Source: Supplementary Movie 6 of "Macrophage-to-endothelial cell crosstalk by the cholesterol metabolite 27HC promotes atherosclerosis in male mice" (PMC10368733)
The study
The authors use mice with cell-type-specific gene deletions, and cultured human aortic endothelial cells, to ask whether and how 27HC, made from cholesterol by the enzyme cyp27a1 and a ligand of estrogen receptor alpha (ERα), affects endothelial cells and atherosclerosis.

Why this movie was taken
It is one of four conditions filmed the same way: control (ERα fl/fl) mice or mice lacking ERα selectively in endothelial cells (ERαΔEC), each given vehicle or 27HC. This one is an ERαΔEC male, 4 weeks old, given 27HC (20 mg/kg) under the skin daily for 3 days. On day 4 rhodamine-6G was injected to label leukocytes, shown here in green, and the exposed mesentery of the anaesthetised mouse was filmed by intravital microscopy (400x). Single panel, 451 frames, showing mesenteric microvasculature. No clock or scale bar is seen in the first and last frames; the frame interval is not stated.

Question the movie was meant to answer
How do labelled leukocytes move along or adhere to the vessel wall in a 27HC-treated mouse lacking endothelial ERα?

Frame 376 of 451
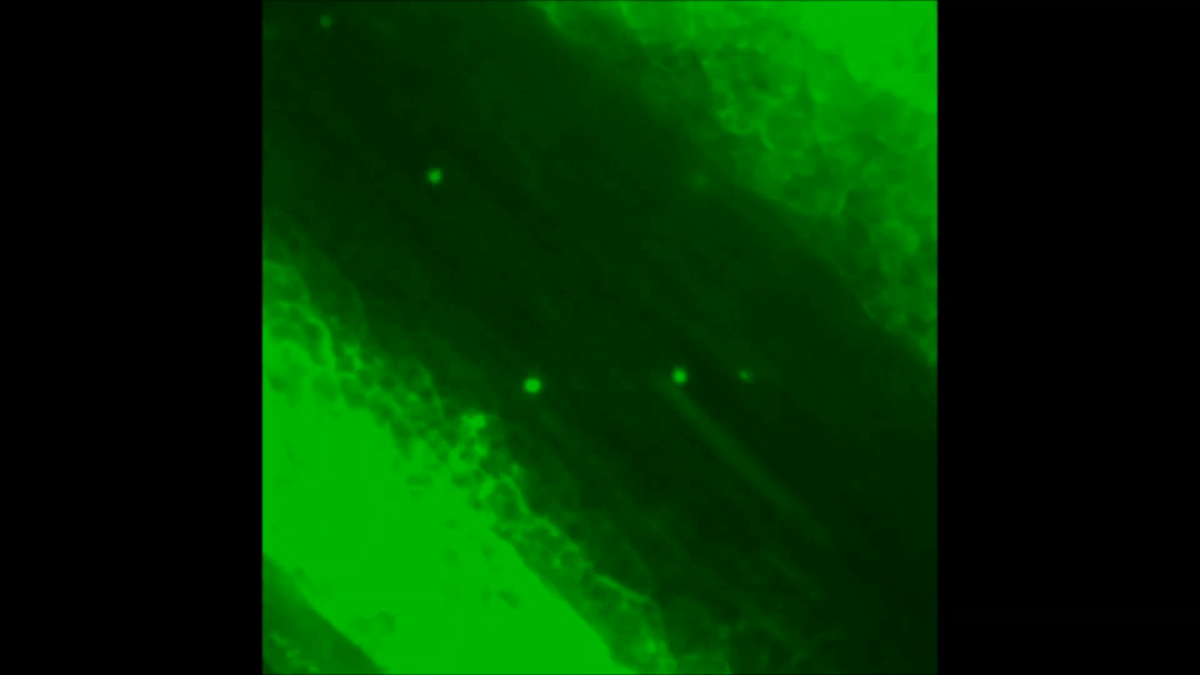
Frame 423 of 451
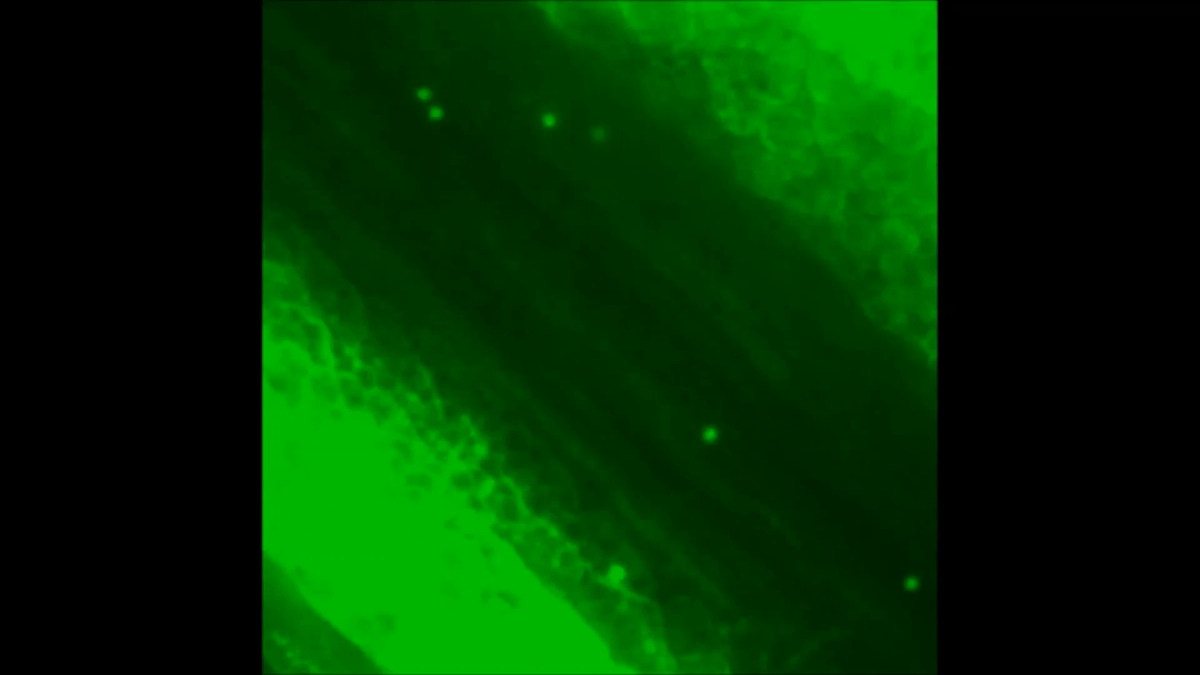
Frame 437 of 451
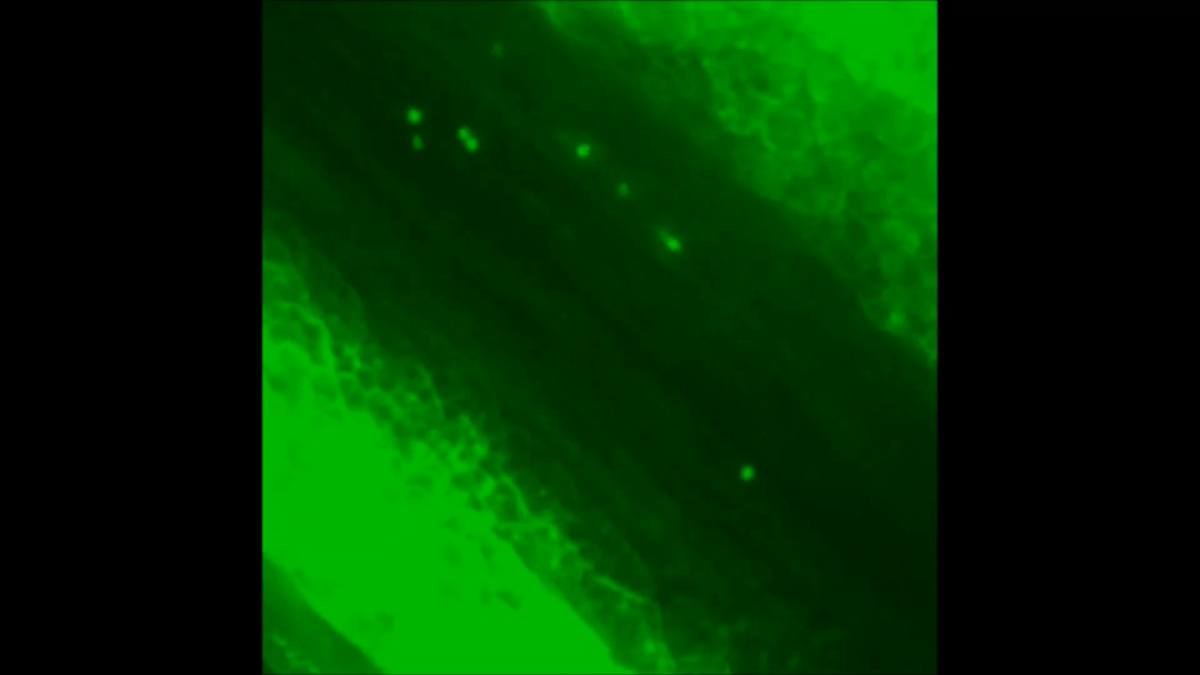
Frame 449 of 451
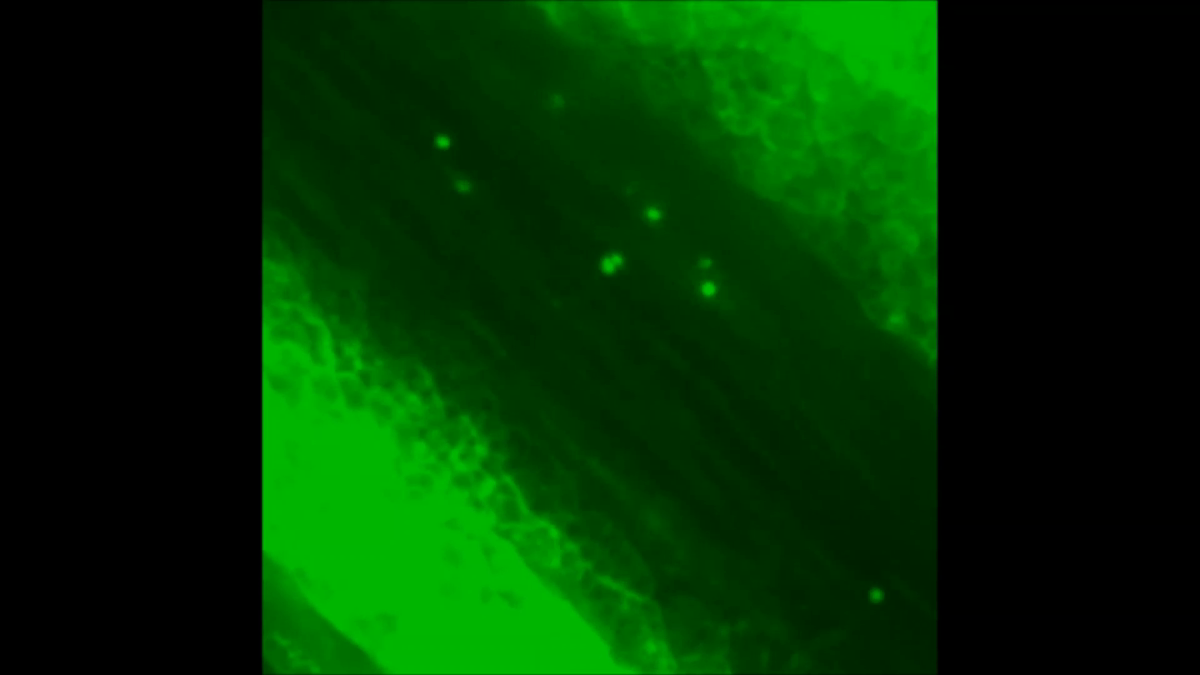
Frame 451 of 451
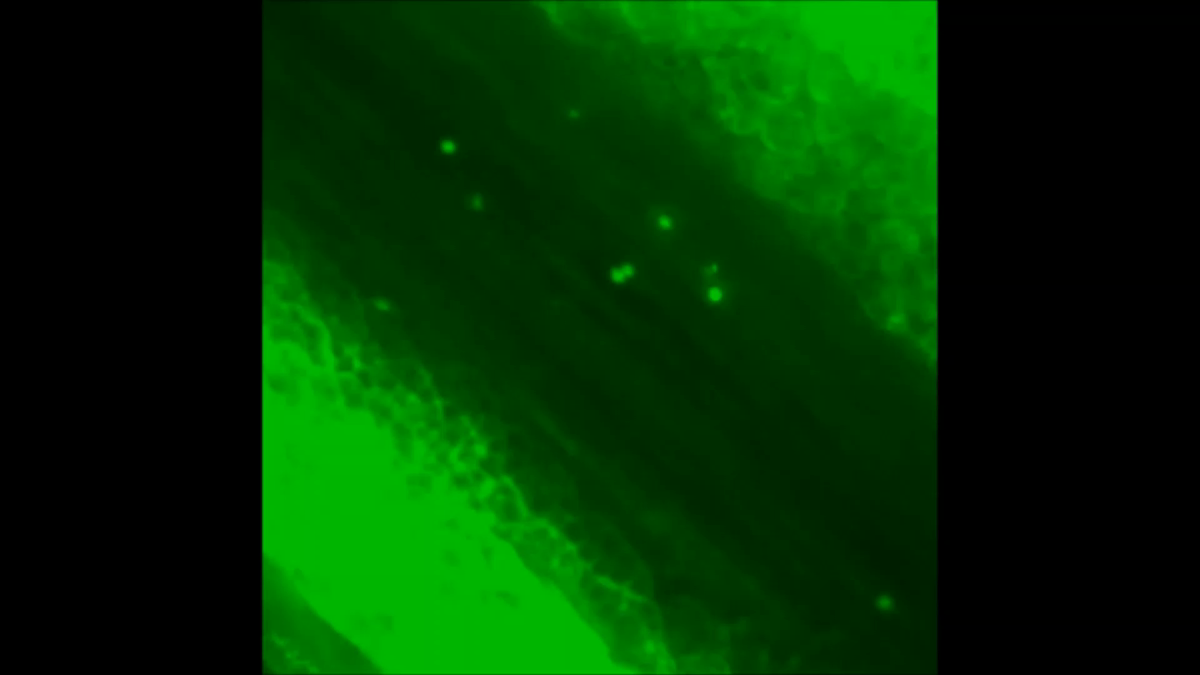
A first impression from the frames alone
Two touching leukocytes skip and turn together, as if physically joined. Seen: two cells close to contact by frame 425, creep while touching, reappear still touching several diameters downstream, and their axis changes from along the flow (437-438) to across it (449-451). Inference: independent rollers would rarely lose and regain wall bonds together, so an intercellular bond is likelier, such as L-selectin on PSGL-1, a platelet bridge or a pre-formed doublet. Established: rolling leukocytes can bind one another through L-selectin and PSGL-1. The rotation could also show how torque acts on a bound doublet. The skip was not imaged continuously, so identity is probable rather than certain.

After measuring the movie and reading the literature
Two touching white blood cells move as one
In one filmed event, two white blood cells that met while rolling along a mouse vein wall stayed one cell width apart through a sudden forward jump and then swung round each other, as loosely attached pairs may do, although a bond between them was not tested.

Two limits come first. Nothing in this movie tests whether the two cells are bound: the dye marks all leukocytes and no adhesion molecule was blocked. And a search for the same behaviour in four other movies, by a method that does find this event, found no second case.

Leukocytes roll along venules by making and breaking bonds with the endothelium, and sometimes one loses its hold, skips downstream and is caught again. The first reader noticed two touching rollers that seemed to skip and turn together.

The observation holds. The cells are apart at frames 415-424, touch at 425 when the trailing one catches up, and creep together to 442 at a spacing of 12.7 +/- 0.4 px, about one cell diameter. The skip was filmed, contrary to the reader's note: 61 px between 442 and 443, blurred; two touching cells again at 444; a further 33 px at 445-446. The axis then swings, about 107 degrees in all by 451, with spacing still 11.5 px. In this movie 0.13% of roller steps exceed 40 px.

Attachment is the likelier reading, about 55%, because the spacing held after recapture while the pair turned. But touching is often not binding. Four contact episodes here were followed by a joint departure. Only this pair clearly kept contact to the end of the record; in a group at 108-109 three of four cells jumped and a touching one stayed, and the group came apart at 115-118; a pair that touched at 121-122 streaked off together but only one cell was left at 125; and at 312 the outcome is unresolved. In Movie 3, three brief contacts ended with one cell leaving. Shared flow, or a knock from a passing cell, therefore remain real alternatives; the pair's light also rises by about 20% after the skip, then partly falls. The reader's "pre-formed doublet" is not what is seen, and L-selectin, PSGL-1 or platelets are not distinguishable.

Touching pairs that travel occur in four of five other movies, most in the crowded Movies 1 and 4, where each image is stored three times. Nothing ties them to 27HC or endothelial ERα.

The paper's intravital passages and figures report velocity and adhesion only; Supplementary Fig. 3 shows knockdown, not imaging. Rolling doublets that form and dissociate are known from mice with altered L-selectin (PMC5437312). What remains is a frame-by-frame view of one pair released, recaptured and turned: a good illustration, one event, an established kind.

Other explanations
1. No bond: contact, push and shared flow (about 30%). The pair lies along the flow and rides together for 4 frames; the 122-124 event shows that contact can be followed at once by joint departure and dispersal. AGAINST: spacing stays 11.5 px for six frames after recapture while the axis turns.
2. Hit by a passing cell, perhaps a faint third cell that stuck (about 12% as the whole explanation; could also be the trigger of a bonded skip). FOR: broad blur at 443, about 20% more light, companions flashing beside the upstream roller at 445 and 447. AGAINST: no third lobe resolved; light partly falls back.
3. Replaced by another pair (under 3%). AGAINST: visible in every frame 442-446 with the same unequal brightness.
4. Doublet pre-formed before entering: not what is seen, the cells are clearly apart at 415-424; an invisible long tether is not excluded.
5. Encoding artefact (under 1%): no repeated frames in this movie, no splice at 442-446.

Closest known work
PMC5437312 (opened, passages): in mouse cremaster venules most wild-type neutrophils roll singly, while L-selectin N138G neutrophils roll as clusters, mostly doublets and triplets, which enlarge by adding cells and dissociate; anti-L-selectin disperses them. SAME: rolling doublets and triplets that form and come apart in view. DIFFERS: mutant L-selectin, different tissue, molecule tested by blockade. LEFT AS NEW: only the frame-by-frame release, recapture and turn of one doublet, which the passages read do not follow. 
PMC4474963 (not opened; simulated tethering of neutrophils with pseudopods) and PMC3281875 (not opened; flow around adherent leukocytes and tumour cells) are near by topic only.

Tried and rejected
- Step correlation (0.99 within the pair over 17 steps) as proof of a bond: touching cells must correlate. The 0.5 correlations for distant cells in Movies 1 and 4 are largely explained by tripled frames and are withdrawn.
- Pair durations in Movies 1, 2 and 4 are inflated threefold: 12 frames there is about 4 images.
- Joint-skip counts in checks missed the known event, so their nulls are discarded. A check finds it: touching pair-frames in this movie 61 (2 both gone, 3 flagged one left, 56 stay), 20-40 px apart 142 (0, 6, 136). Two of the three 'one left' flags here are the group at 106-108 and the third is 122, which is a joint departure by eye. The 312 event ends as one bright spot with a faint neighbour, so contact afterwards is unresolved.
- Other movies, a check: touching 'both gone' 0 of 1,015, 5, 30 and 2,129 pair-frames (Movies 1-4); 'one left' flags 19, 2, 7, 17. Viewed by eye: 12 of 19 in Movie 1, all in Movies 2 and 3, none in Movie 4. Several are one cell detected twice.
- First Movie 3 pair count (2,359) was static false detections. A 255 deg turn in Movie 4 was not checked and is not used.
- A touching triplet in Movie 2 (113-152) turns slowly but does not skip.

